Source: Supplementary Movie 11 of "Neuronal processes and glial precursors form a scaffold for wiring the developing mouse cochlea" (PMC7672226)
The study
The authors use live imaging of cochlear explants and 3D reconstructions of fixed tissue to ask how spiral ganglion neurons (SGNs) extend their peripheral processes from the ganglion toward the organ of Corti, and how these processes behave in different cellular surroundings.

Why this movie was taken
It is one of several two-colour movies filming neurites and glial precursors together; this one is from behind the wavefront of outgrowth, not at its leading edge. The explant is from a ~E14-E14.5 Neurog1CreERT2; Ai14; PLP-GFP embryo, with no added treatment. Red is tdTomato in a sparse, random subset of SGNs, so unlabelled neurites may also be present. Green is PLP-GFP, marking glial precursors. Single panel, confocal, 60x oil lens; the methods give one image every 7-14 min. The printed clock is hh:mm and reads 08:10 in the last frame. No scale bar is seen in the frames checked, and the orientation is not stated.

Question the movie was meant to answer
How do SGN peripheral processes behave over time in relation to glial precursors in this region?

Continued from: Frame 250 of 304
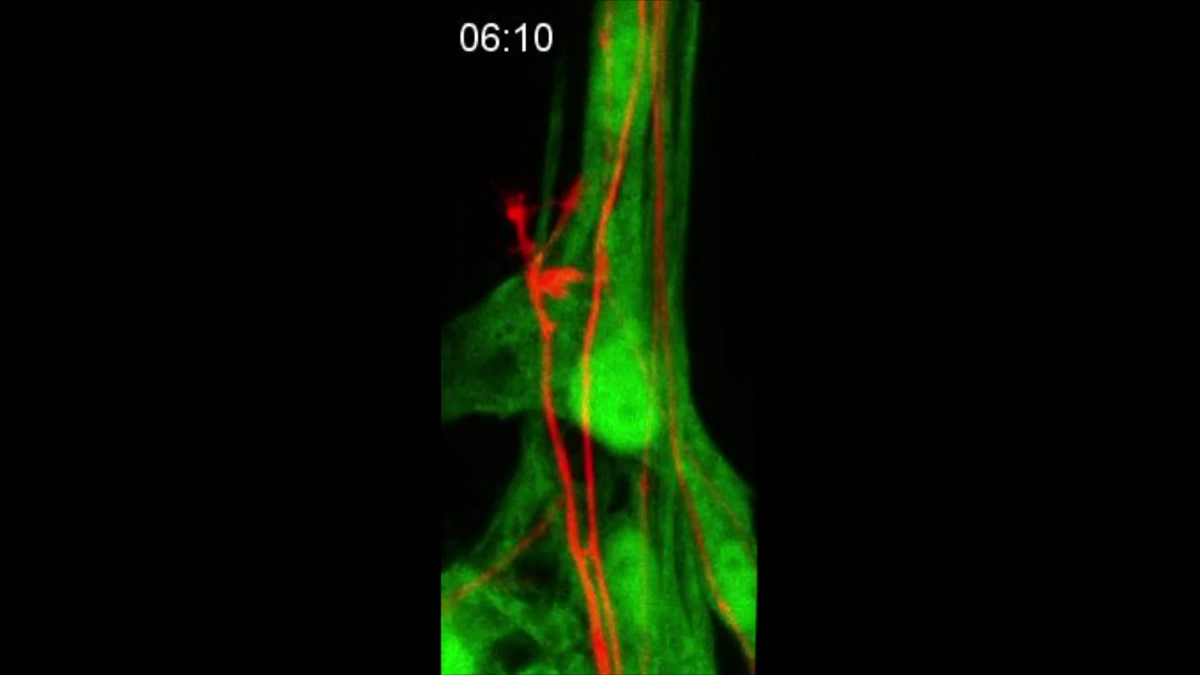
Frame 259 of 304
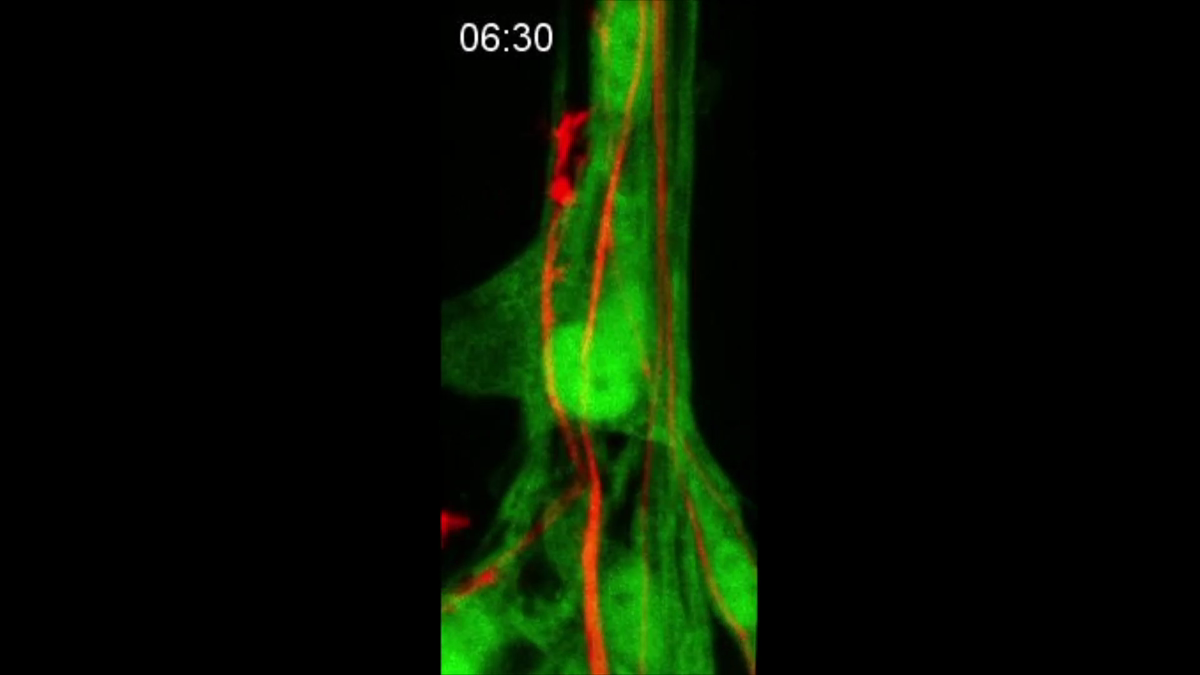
The spiral ganglion growth cone has resolved its three-way choice and resumed growth. By 06:20 the arm facing the lead shaft has shrunk to a small spur, while the two forward arms draw into one compact swelling still fed by two fine strands, so these arms probably merged rather than one simply losing. Forward gain is almost nil during this sorting. By 06:30 the cone stretches ahead by a large part of a cell-body length and forks between the thin glial process and the strand's edge. Growth in the gap suggests adhesion to both surfaces, though unlabelled neurites could contribute.

Behind it, the neurite and lead shaft zipper together farther along their length, while the bright central PLP-GFP body shifts sideways against the new neurite. The broad glial sheet's edge fringes briefly, then smooths along that neurite.

A swelling appears on the stalled oblique process, possibly a follower or renewed transport, and another tdTomato tip enters nearby over a glia-free gap, showing continued recruitment.

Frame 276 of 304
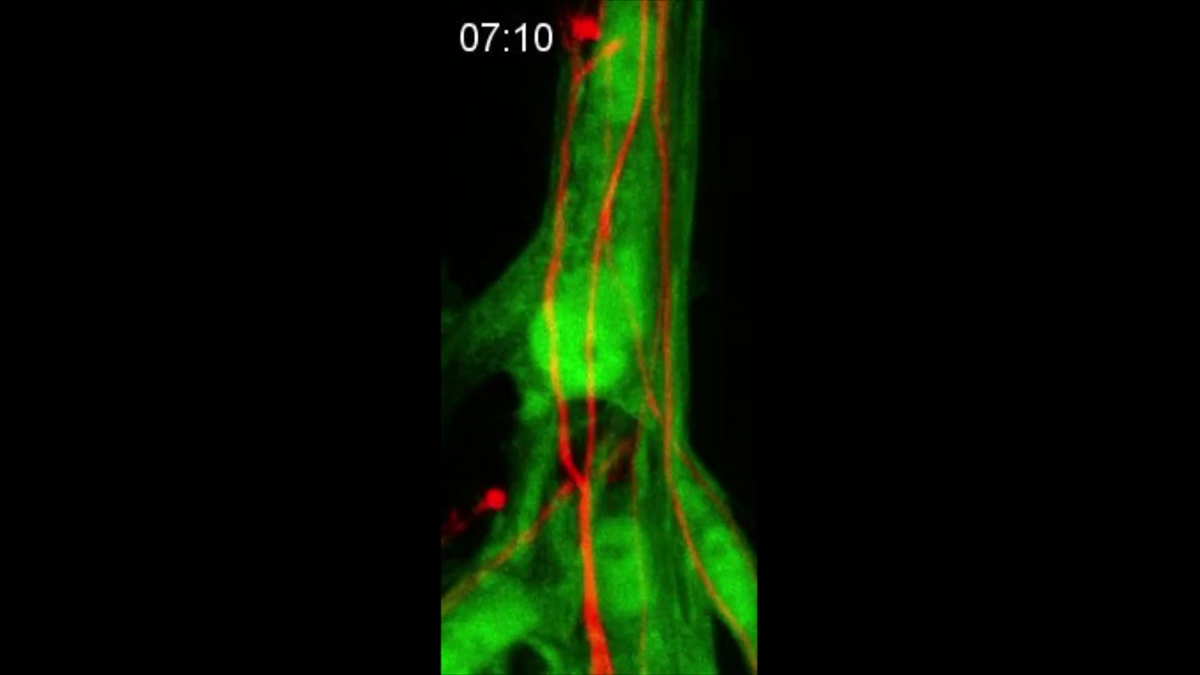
The leading spiral ganglion growth cone has changed from sampling two surfaces to directed growth, and is now branching again. By 06:40 its fork has collapsed into a narrow, elongated cone along the strand's edge, which advances nearly one cell-body length before reaching the field edge around 07:00. There one arm ends in a rounded swelling while another crosses onto the upper PLP-GFP precursor, suggesting competing adhesions. The neurite behind thins and smooths, consistent with microtubule consolidation.

The oblique process is no longer stalled: a dim tip emerges beyond the lead shaft by 06:40, reaches toward the next thin neurite by 07:00, then broadens beside it. It probably crosses above or below the shaft, so meeting a neurite need not capture a growth cone.

The tip over the glia-free gap splays, elongates and then rounds while gaining ground, so visible glia are not essential for advance. Meanwhile, the central glial body edges forward and the broad sheet's lower margin withdraws, reshaping the substrate.

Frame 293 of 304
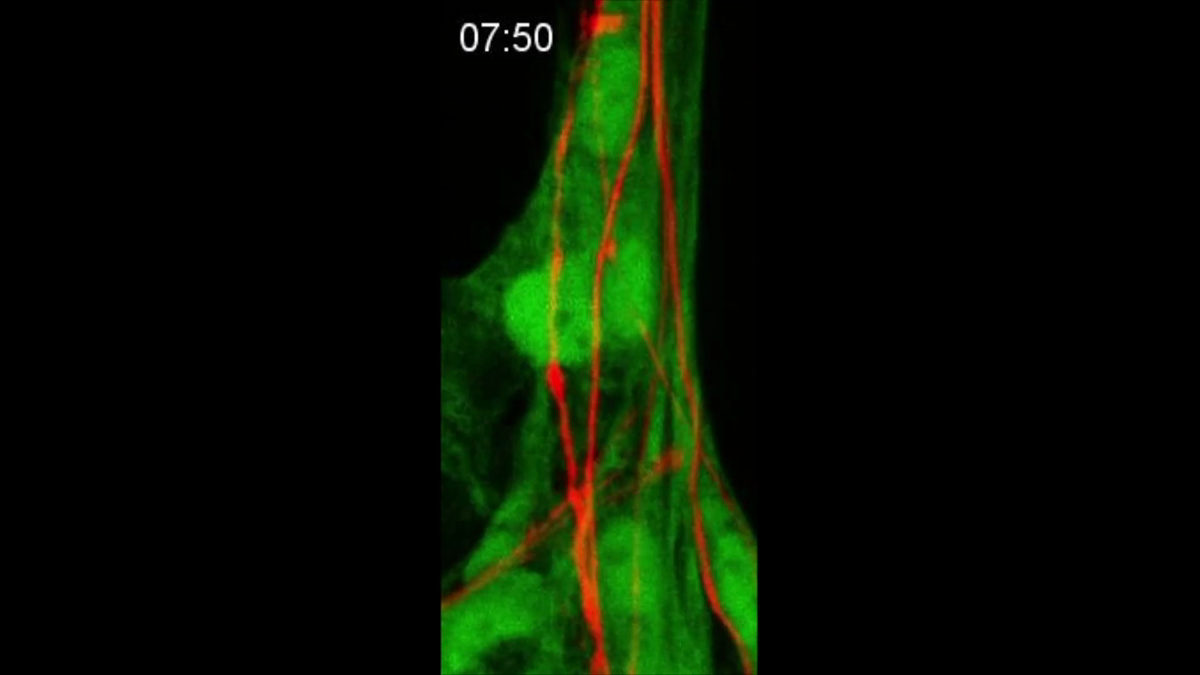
The spiral ganglion processes now diverge in behaviour on the same path: one withdraws while others grow. The tip over the glia-free gap, a rounded bulb at 07:10, hooks against the neighbouring glial strand, then shrinks and is gone by 07:50. This is probably retraction, though a focal shift could contribute. A process can thus advance briefly without visible glia, but this one did not sustain it, even on touching a glial strand.

A swelling crosses the lead shaft and a thin neurite from 07:30, nearing the opposite-flank neurite by 07:50. It may be the oblique process's branch or a follower, since a second dim strand persists, and it again crosses neurites without being captured.

By 07:40 a bright swelling climbs the newer neurite to the central PLP-GFP body, then stalls. The thicker segment behind it suggests a follower, but a varicosity is possible. The leading cone gathers on the upper precursor with little visible gain. The central glial body shifts sideways and forward as faint membrane spreads into the gap, extending the substrate.

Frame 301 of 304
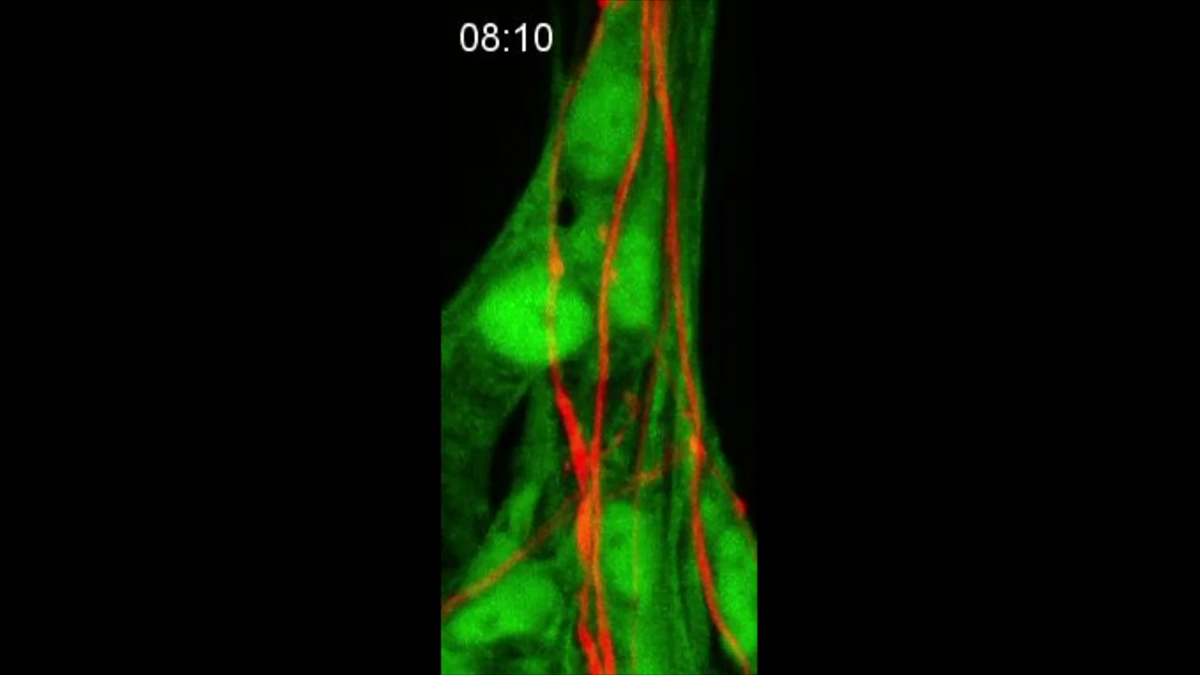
The spiral ganglion processes are still sorting contacts rather than advancing together as the movie ends. The process crossing the path has reached the opposite-flank neurite: by 08:00 a short projection turns forward along it, and by 08:10 labelled material gathers at the contact. Adhesion probably holds it there, though capture is unproven.

The bright swelling beneath the central PLP-GFP body stretches and slips back toward the branch point, broadening there by 08:10 while the neurite ahead stays continuous. This fits a follower withdrawing along an established neurite, or a varicosity moving backward. The beaded process over the upper precursor is reduced to a short stub on the lead shaft, near where the neurite from the opposite flank joins it; that neurite's far end has probably retracted to its shaft contact. The leading cone remains splayed at the field edge at 08:00, then mostly leaves view.

The upper precursor slips slightly backward and the central body rounds and separates from its neighbour. Gaps open in the glial sheet beside it, while faint membrane spreads farther over the flank. Behind the wavefront, then, glia and neurites form a shared but changing path that permits extension without guaranteeing it.

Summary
Spiral ganglion neurites grow by growth cones that test nearby surfaces, keep some protrusions and lose others, leaving thin shafts that join a shared, glia-lined path. At 00:00, tdTomato neurites already ran along a PLP-GFP scaffold. One cone barely moved for 20 minutes, then surged, forked over a glial body by 00:50 and joined the strand, gaining just over three cell-body lengths in its first hour and reaching the field edge by about 02:00. Later processes followed unevenly. One reached the field edge, then withdrew about three cell-body lengths between 04:10 and 04:30 while the lead shaft stayed intact. Another left the opposite flank at 03:30, met the lead shaft by 05:00, probably rode along it and left it over the upper precursor at 05:40, then lost its far end by 08:00. A new cone climbed the shaft from 04:30, left it at 05:30, split into three arms at 06:10, and reached the field edge around 07:00. The oblique process withdrew and stalled; by 08:10, labelled material from its side had crossed the lead shaft to the opposite-flank neurite. Glial bodies meanwhile shifted, mostly forward, and their sheets spread and withdrew. Adhesion and cytoskeletal stabilization probably decide which extensions persist.

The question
Partly answered. Behind the wavefront, neurites mostly extend along glial precursors and earlier neurites, but advance intermittently. They fork, slow, change tracks and sometimes retract, while the glia move too. Frames 117 and 156 show passage through glial territory into the strand; frame 207 shows retraction despite contact; frames 229 to 276 show a cone leaving a shaft, sorting its arms and advancing along the strand's edge. Glial contact therefore accompanies growth without ensuring it. In the companion movie from behind the wavefront (Movie 10), neurites likewise climb glial strands while one process withdraws. In a wavefront movie (Movie 7), a tip reaching beyond the glia thins and withdraws within about 2.5 hours. These are single examples and do not compare rates. Whether glia guide neurites is unresolved here: unlabelled neurites may be present, depth is uncertain, and nothing was perturbed. In other work, mice lacking neural crest-derived Schwann cells still send afferents to the organ of Corti, but radial fibres are disorganized and many overshoot [PMC3981815], so glia help targeting without being needed for all outgrowth.

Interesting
First, processes cross or swap labelled neurites. One from the opposite flank crossed a thin neurite, joined the lead shaft and probably left it for the upper precursor (frames 194 to 250); another crossed the shaft to the opposite-flank neurite (frames 276 to 301). This could mean selective adhesion or crossing at another depth. I am fairly sure of the crossings in projection, but not of contact. Denser neuronal labelling with 3D imaging, then adhesion-molecule disruption, could test this.

Second, glial bodies moved along the path while neurites persisted (frames 194 to 241), then one slipped slightly back (frame 301). This could be whole-cell migration or nuclear movement within a long cell. Movement is clear; its type is not. Sparse membrane and nuclear labelling could separate these, and glial ablation could test whether neurites need the cells.

Third, one neurite withdrew beside a stable shaft (frame 207), suggesting that stability is set within each neurite rather than by the path alone. Retraction is likely, the explanation speculative. Imaging microtubules and calcium, with local myosin inhibition, could test it, alongside controls for light damage.

